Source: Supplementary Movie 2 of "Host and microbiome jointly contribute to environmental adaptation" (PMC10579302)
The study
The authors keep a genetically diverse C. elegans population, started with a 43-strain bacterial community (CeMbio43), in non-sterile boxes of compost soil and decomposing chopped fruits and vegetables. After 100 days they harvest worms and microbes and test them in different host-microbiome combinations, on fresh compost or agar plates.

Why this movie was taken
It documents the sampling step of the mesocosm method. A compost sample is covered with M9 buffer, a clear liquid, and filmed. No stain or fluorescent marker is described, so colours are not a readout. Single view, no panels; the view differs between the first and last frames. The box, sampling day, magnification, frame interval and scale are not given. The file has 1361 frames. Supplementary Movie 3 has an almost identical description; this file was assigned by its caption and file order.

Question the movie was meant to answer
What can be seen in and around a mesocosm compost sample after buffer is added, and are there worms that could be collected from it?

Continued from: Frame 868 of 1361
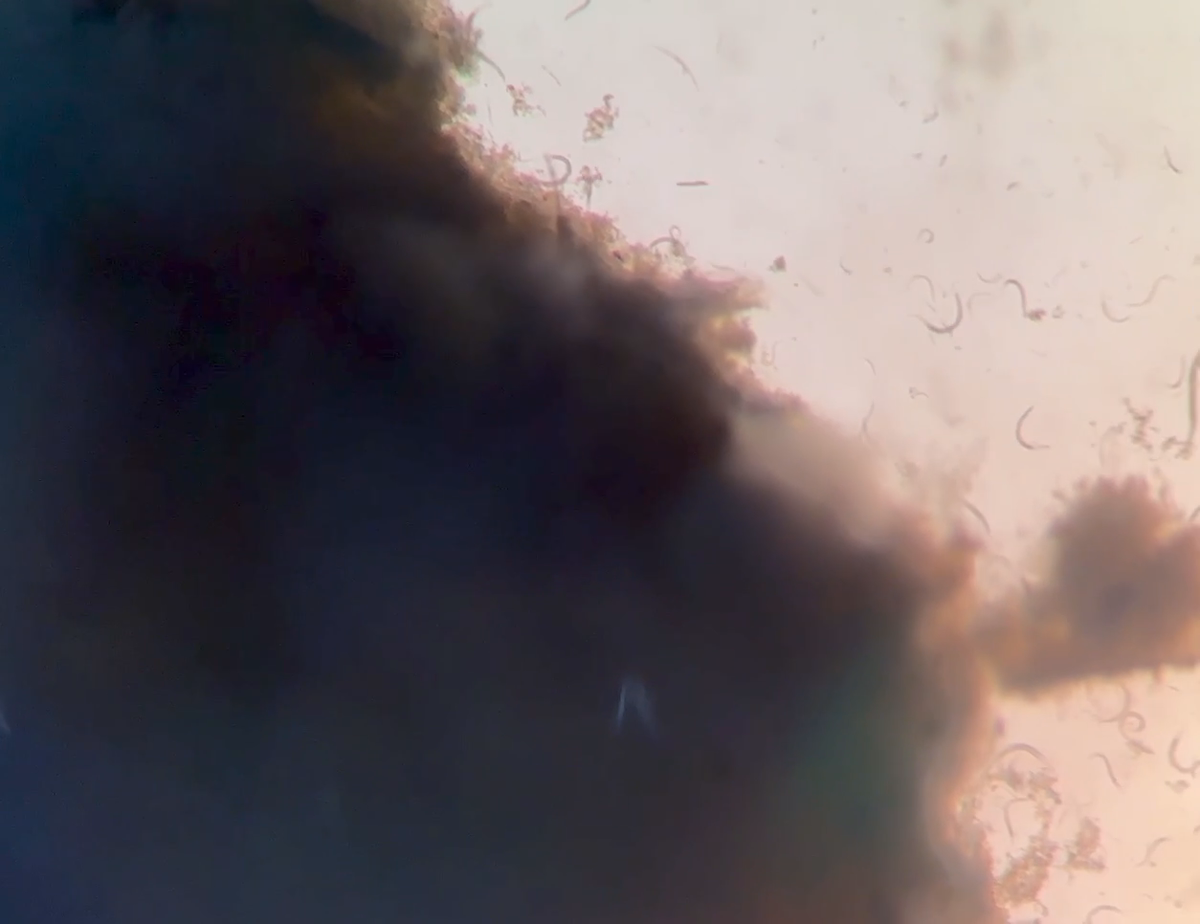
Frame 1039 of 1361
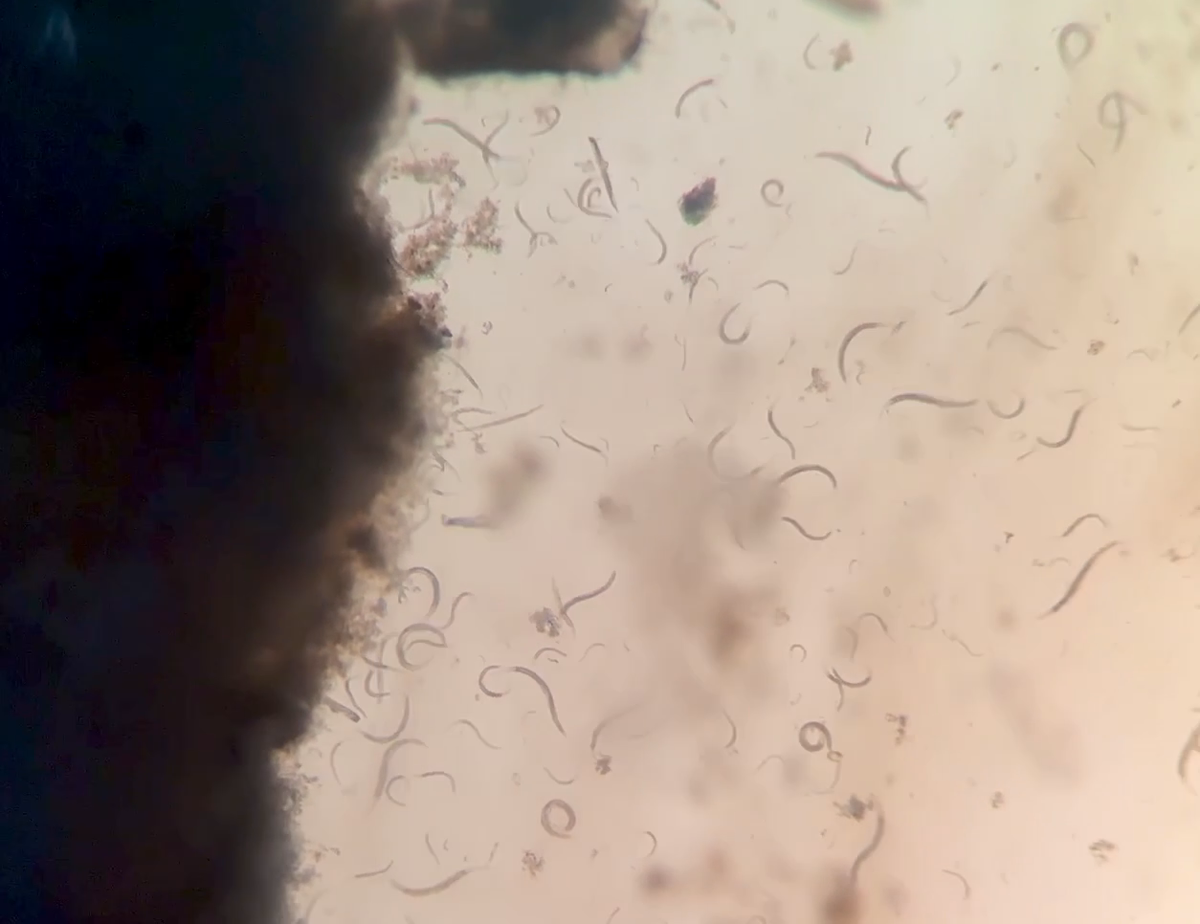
The open buffer beside this newly viewed stretch is crowded again: several dozen worms, from short threads to long, thick bodies, spread well away from the lump. They are far denser than in the sparse buffer around the lump's tip, but no denser than in the field where the movie began. That range of sizes again fits overlapping generations fed by compost microbes. The view keeps moving along the lump, so this is a crowded region coming into sight, not a sudden exodus.

The worms drive their own shape changes, because small particle clusters keep nearly the same spacing while bodies between them bend. Beside one such cluster, a worm goes from a shallow curve to a hook, then to a gentle S with one end near the particles, perhaps grazing or just touching. Along the lower margin, large worms loop and unfold in a crowd. Food may hold them there, or they may have been rinsed from the surface; low oxygen inside the rotting lump could also favour its edge, but that is a guess.

A straight projection on this margin stays rigid, probably a hair, hypha or dead worm.

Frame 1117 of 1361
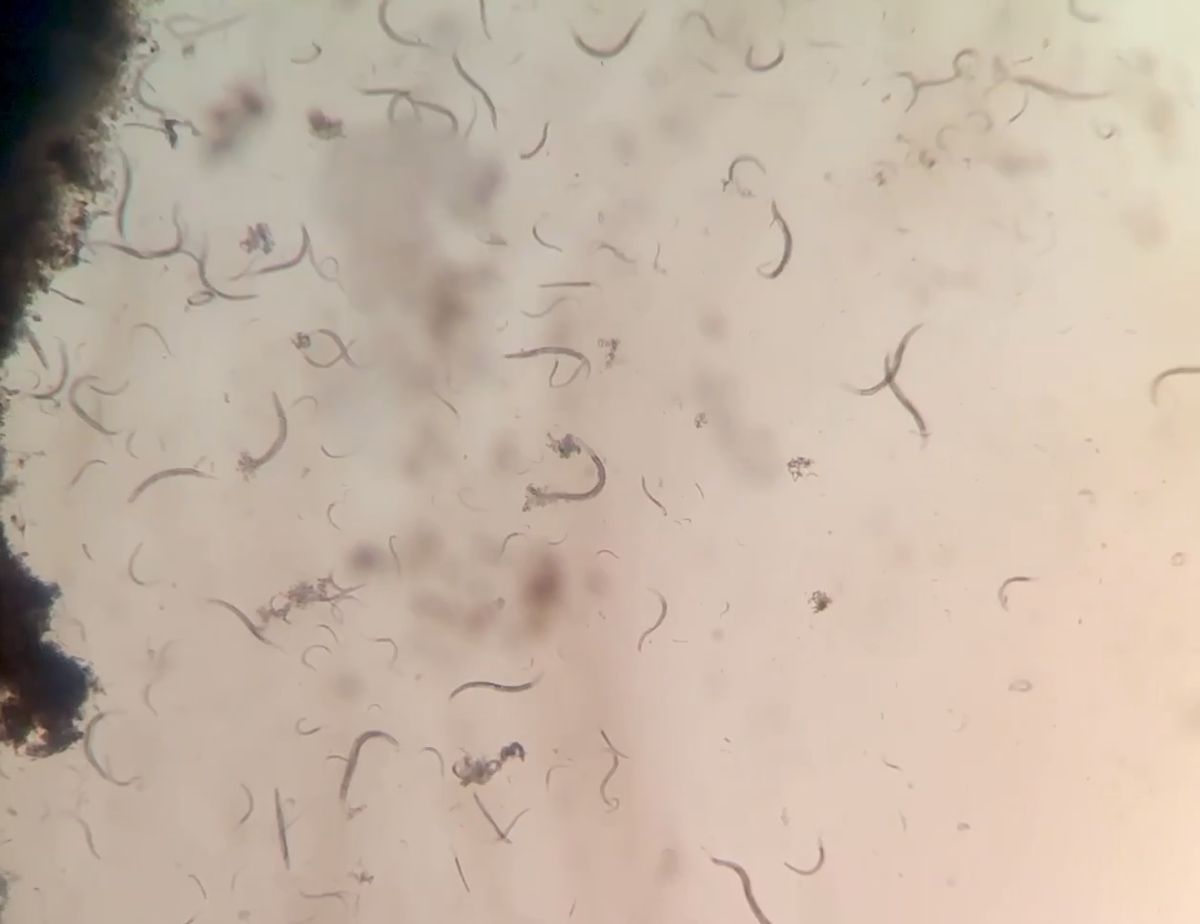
Contact between worms here can outlast a passing collision. Out in the buffer, two large worms overlap as a ring and crossed shape early in this interval, lie as nested arcs, cross, nest and cross again, keeping their place relative to a nearby particle. They stay together through about two full bend cycles, flexing nearly in step. Neither is visibly held by a clump, unlike the tethered worm of the opening pair, so pure chance is less convincing. In *C. elegans*, a male presses his tail along a partner to find the vulva, so mating is possible, but sexes are unresolved and sticky material could also hold them.

The worm at the particle cluster keeps one end there while its free body swings from an S to a deep hook; particles now also cling near its other end, favouring snagging over feeding alone.

Along the lump, long worms coil, unfold and cross. Worms remain plentiful beyond that margin but thin out in the farthest buffer, which supports patchiness: shelter, food or incomplete dispersal could explain it.

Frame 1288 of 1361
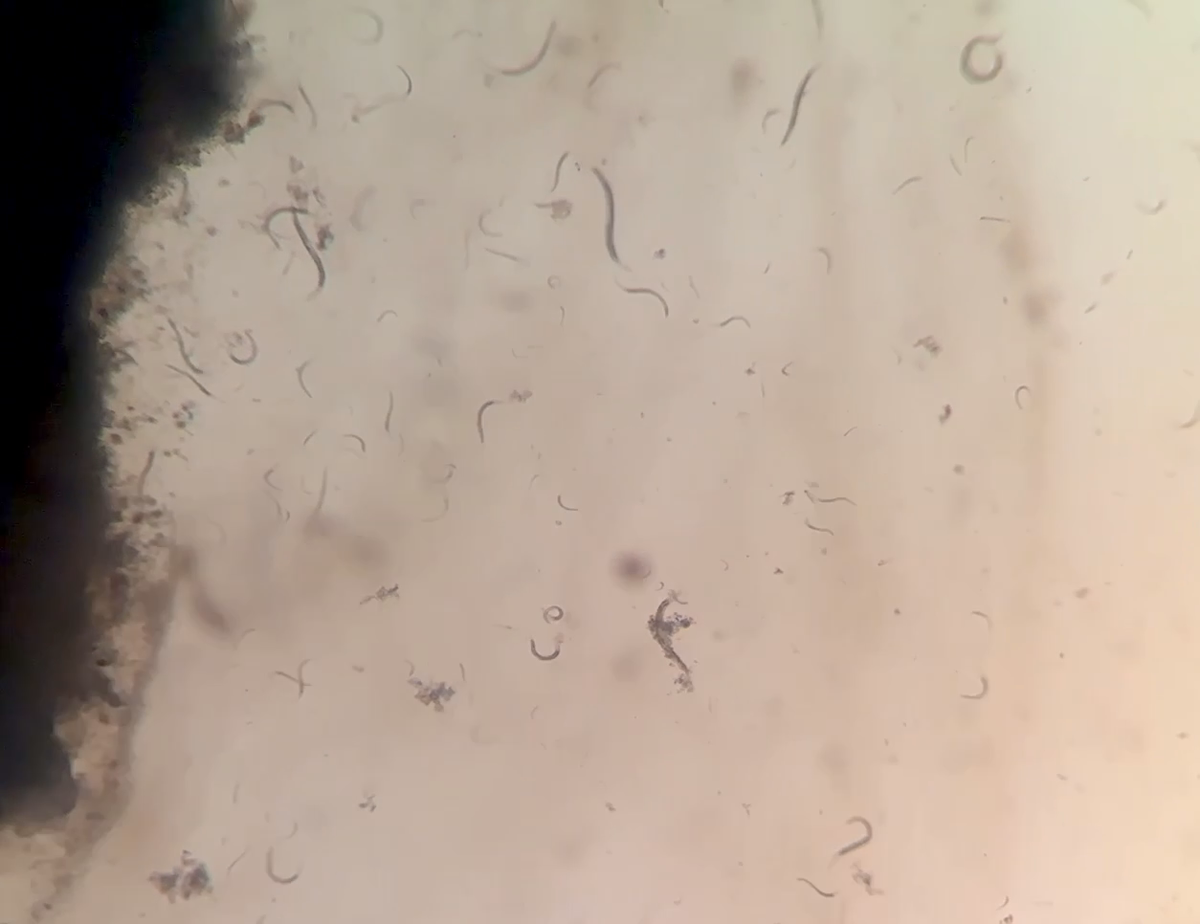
Posture at one moment turns out to be a poor sign of life here. One thick, hooked worm keeps almost the same bend until it leaves view, so it is probably dead, quiescent or paralysed; in other work, healthy *C. elegans* in liquid alternate swimming with quiescent bouts lasting minutes (PMC2834598). Its neighbour looks straight at first, then passes through an arc, an S, a straight line and another arc, drifting slightly away: a swimming worm caught mid-beat. A large worm in open buffer shows why brief stillness proves little: it folds from a shallow wave into a hairpin, holds it for about 60 frames, longer than an ordinary beat, then opens and curls into a closed ring.

The large pair stays in contact, looped and then arced, before leaving view early in this interval, still compatible with mating or sticking. Beside the newly seen crumbling margin, a thick worm flexes within particles. Further along, the buffer holds fewer large worms and mostly small ones, continuing the patchiness. A debris-coated body there already alternates between nearly straight and bent, so it is probably a live worm beating under its coat, not a carcass.

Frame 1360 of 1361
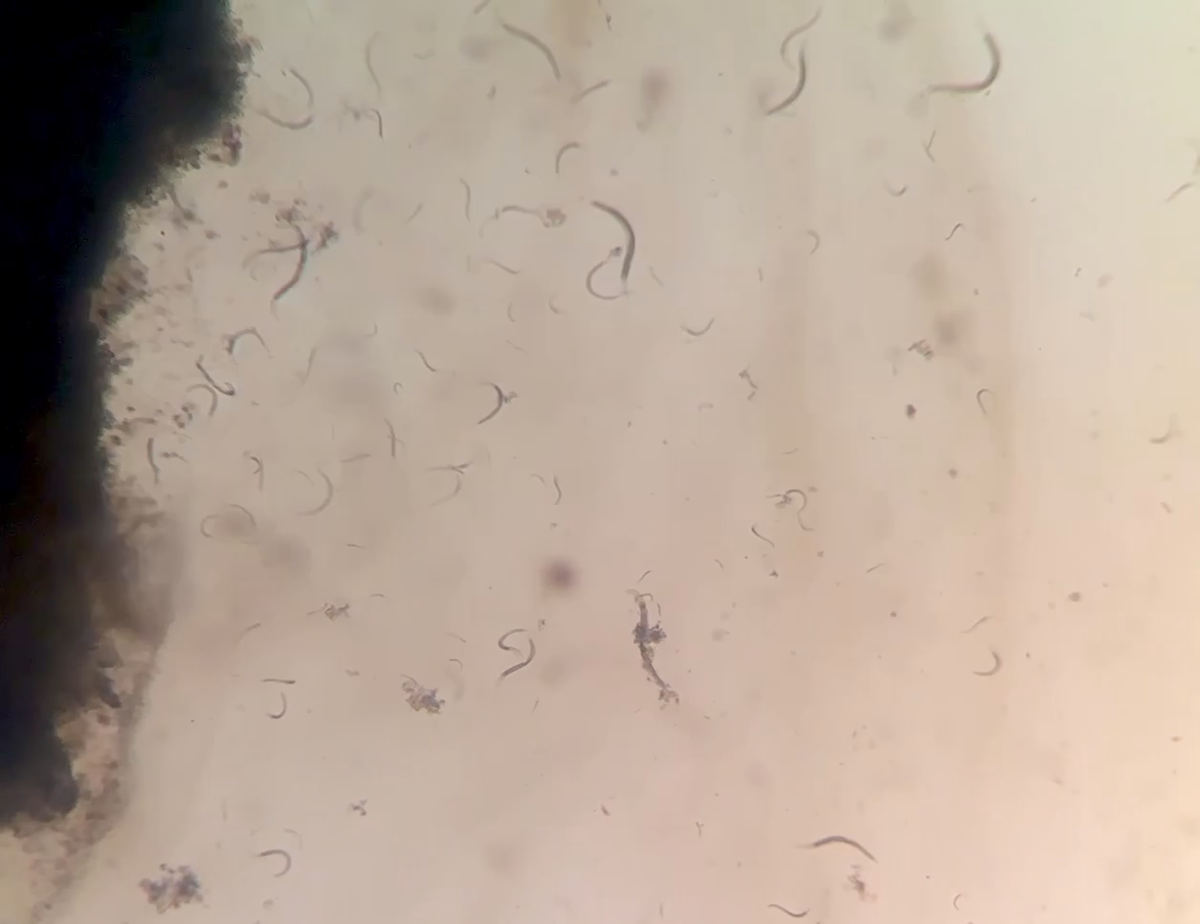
The worms keep beating to the end, even one coated in debris. The coated worm bends one way, straightens, bends the other way and returns about every 36 frames, close to the rhythm of an uncoated thick worm nearby, so its coat has not stopped the swimming circuit. Loose particles and blurred objects rock back and forth while the lump stays still, so the buffer itself moves, but such rocking cannot bend one body in this repeating pattern.

A large worm beyond the crumbling margin stays ringed for the first part of the interval, then opens into a wave and finally a hook. A worm with one end at a particle bends one way and then the other without leaving, so it is tethered or staying to graze. Two smaller worms go from separate curls to crossed bodies, and a slim worm stays by one end of a thick one; mating, sticking and chance all remain possible.

Buffer thus leaves many live worms, in a range of sizes, accessible for collection. Their species, and any worms inside the lump, remain unknown.

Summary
The sample is a small food web. Decaying plant matter feeds microbes, nematodes probably graze on them, and the mix of small and large bodies suggests that the worms reproduce there. In the buffer many worms swim, each bend coming from body-wall muscle shortening on one side and then the other, with a full cycle about every 25 to 45 frames.

Times are frame numbers because the interval is unknown. At frame 1, dozens of worms lie free or tangled beside the lump. By frame 172, changing bends among stationary debris show that many are alive, including a thick worm held by one end at a particle clump. By 343 some have coiled and reopened, and the held worm has swung free near 253 with particles still on its end. By 514, worms move through the gap beside the debris without a net rise in occupancy. From about 570 the view moves along the lump, so later differences are mostly between places. Worms border its skin-covered margin at 727 and crowd open buffer at 1039, about as densely as in the first field or less. By 1360, large worms are fewer away from the lump, but active bending continues, even in a debris-coated worm.

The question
The movie answers the question partly. It clearly shows that there are worms to collect: many lie free in the buffer at frames 1, 514, 1039 and 1360, and changing postures from frame 172 onward show that many are alive. Around them are granular clumps, plant fragments, probable fruit or vegetable skin and filaments that may be hairs or hyphae. A few worm-like bodies stay still and may be dead, quiescent or empty cuticles.

The movie does not identify the species, sexes or bacteria. It does not show how many worms remain inside the lump, or whether buffer brought them out. There is no view of this sample before buffer, and worms are already free at frame 1. The study's Supplementary Movie 1 shows upper-layer compost at day 244 crowded with worms, but it is not a matched before view. No collection is shown.

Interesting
First, some worms keep one end at a particle while the body flexes (frames 1 to about 253, 727, 1117, 1360), and one is coated in debris yet beats at nearly the usual rhythm. Supplementary Movie 3 also shows a large worm whose end stays at a clump before it comes free. In other work, certain bacteria glue swimming *Caenorhabditis* together by their tails (PMC3898767). Microbial adhesion is possible here, and particles left on a freed end fit it, but snagging is as likely and no tail-joined stars are evident. High-magnification imaging and sequencing of attached material, then exposing clean worms to the isolates, would test it.

Second, some worms stay in contact through repeated bends: a slim worm with a thick one (172 to 343) and two large worms (about 1045 to 1160). This could be mating, which would mix genes in a diverse population. I have low confidence, because sexes are unresolved and sticky particles are common. Scoring male tails and genotyping offspring for outcrossing would test it.

Third, density varies along the lump: slender bodies are roughly twice as dense at 1039 as at 1360, and sparser still around the lump's tip. I am fairly sure of the patchiness, but not its cause: food, oxygen, shelter or rinsing could produce it. Mapping worm stages, microbes and oxygen in undisturbed compost, then repeating the counts after buffer, would separate these.

